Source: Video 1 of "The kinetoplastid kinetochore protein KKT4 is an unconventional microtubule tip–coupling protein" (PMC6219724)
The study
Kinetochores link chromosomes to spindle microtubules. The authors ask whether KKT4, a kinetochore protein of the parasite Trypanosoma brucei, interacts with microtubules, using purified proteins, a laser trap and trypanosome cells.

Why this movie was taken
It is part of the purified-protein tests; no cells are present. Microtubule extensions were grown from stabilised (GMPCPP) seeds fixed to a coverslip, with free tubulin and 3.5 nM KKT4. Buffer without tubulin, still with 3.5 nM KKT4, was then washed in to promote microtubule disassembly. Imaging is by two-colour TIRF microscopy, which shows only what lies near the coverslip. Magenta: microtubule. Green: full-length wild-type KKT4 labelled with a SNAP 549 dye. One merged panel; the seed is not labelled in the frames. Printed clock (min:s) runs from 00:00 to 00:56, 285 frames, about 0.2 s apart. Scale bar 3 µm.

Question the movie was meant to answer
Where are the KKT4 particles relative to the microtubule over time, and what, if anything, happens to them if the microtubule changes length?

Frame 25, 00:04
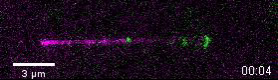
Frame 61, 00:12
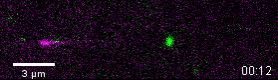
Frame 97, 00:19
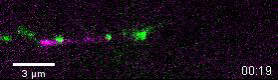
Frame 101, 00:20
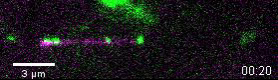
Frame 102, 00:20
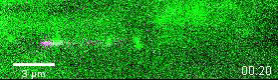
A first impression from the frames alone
KKT4 alone stays on a depolymerising end for more than 10 µm. Seen: the outermost KKT4 particle retreats with the end through almost the whole extension. Where the lattice lies close to the coverslip (00:09, 00:12, 00:20, 00:22), tubulin runs up to the particle and none is visible beyond it. Inference: no other kinetochore protein is needed to stay on a shrinking end, so KKT4 could couple chromosomes to spindle microtubules. Flow is an unlikely cause, because loose masses mostly travel the other way and wall-bound neighbours stay put or wander. The number of KKT4 molecules in the particle is unknown, so this could be a multimer property.

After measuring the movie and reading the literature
Parasite kinetochore protein rides a shrinking microtubule end
In one filmed event, a spot of a purified trypanosome protein stays on a microtubule's end while it shrinks by about 12 µm, a result the source paper itself states, counts and plots from this same movie.

Three tests the wider claim needs cannot be run here: a control without KKT4 or with mutant KKT4, a calibrated count of molecules in the spot, and any test in cells. What follows is one microtubule and one shrinkage event.

Kinetochores must hold microtubule ends that are falling apart. In this event the microtubule first extends about 2.6 µm beyond the outer KKT4 spot. The spot is nearly still until the shrinking end arrives, then retreats 12.05 µm between frames 25 and 171. Just beyond it, tubulin signal averages zero (-0.23 ± 0.22), while the same measurement beyond three lattice spots gives +10 to +23. Frame by frame, 2 of 136 show signal ahead, as chance predicts, against 35 of 38 and 23 of 31 for two lattice spots. All 4 of 4 spots that the end reached joined it; two others vanished first.

Artefacts fail. The inner edge does not drift. Loose masses step outward in 42 of 68 frame pairs and inward in 13, so flow is uneven but mainly opposes the motion. The bright inner patch is not a permanent seed: it is lost from its outer side as KKT4 passes, and KKT4 stops about 0.8 µm further in.

Some results limit the reading. The end seems to arrive 1.5-2.5 s before the spot begins to move, and speed varies two- to fourfold. The tip spot is 1.6 to 3.8 times as bright as dim lattice spots and lasts about 51 s, against 5.4 s mean residence on stabilised lattice. Several molecules or exchange are likely; single-molecule tracking is not shown.

So tip-tracking is seen. Mechanism and chromosome coupling are untested, and sufficiency of KKT4 comes from the purified design. Video 2 offers a parallel: a bead with a KKT4 fragment is carried to the seed.

The source paper already reports this: 26 of 28 encounters tracked, 2 did not, and Fig. 5A prints a kymograph of this movie. Fig. 2, Fig. 4, Methods and Fig. S2 add no control without KKT4 and no count for tracking spots. A later paper restates it and finds oligomers. Nothing in the finding is left as new.

Two leftovers: the kymograph's time bar looks about 1.6 times too long, and shrinkage is slower after spots merge, but brightness and speed do not correlate (rho = 0.16, p = 0.59). The finding is sound and is the paper's own headline result.

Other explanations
1. Flow pushes the spot inward (about 1%). Against: loose off-axis masses step outward in 42 of 68 consecutive-frame pairs and inward in 13, median +13.5 px (brightest-mass linking is crude). Lattice spots do not stream inward. The 13 inward steps mean flow is not uniform.
2. Spot stuck to the glass (under 1%): it moves 12 µm with the end.
3. Stage drift (under 1%): inner edge at x 40-42 throughout frames 1-180.
4. Green bleed-through: possible for red/blue signal in the spot itself, but windows start 8 px away.
5. Hidden distal lattice above the TIRF layer (about 2%): 134 of 136 frames show nothing ahead, against 3 of 38 and 8 of 31 for two lattice spots.
6. Only multimers track (cannot be excluded for this event, about 10% as a general rule): the tip spot is brighter than dim lattice spots and KKT4 oligomerises. The paper's lattice particles are 72% unitary brightness at 1.5 nM, but this is not the depolymerisation assay at 3.5 nM, so it is weak evidence against.

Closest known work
PMC6219724 (opened): the source paper; same movie, same claim, with counts. Nothing in the assigned finding is left as new.
PMC8443799 (opened in passages): nearest other paper; restates KKT4 attachment to growing and shortening tips and finds it dimeric to tetrameric. It differs in being structural work, with no new tip-tracking movie in the passages read.
PMC6927755 (opened by keyword, a check, only reference-list hits; abstract): human Ska-Ndc80 tracking and force coupling.
Not opened, abstracts only: PMC4821239 (yeast Dam1 ring coupling), PMC3923297 (Ska binding to straight and curved microtubules), PMC13144512 (Ska-Ndc80 oligomers stabilise ends against shortening).

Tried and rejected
Flow, drift, glass adhesion, repeated frames, hidden distal lattice, and bleaching of the inner patch were tested and rejected. Slowing by KKT4 load was tested and not supported. Molecule counting was abandoned: pixels saturate, and the paper's dye brightness cannot be transferred to this 8-bit display. The Fig. 5A time-bar mismatch is a likely labelling slip, not biology.

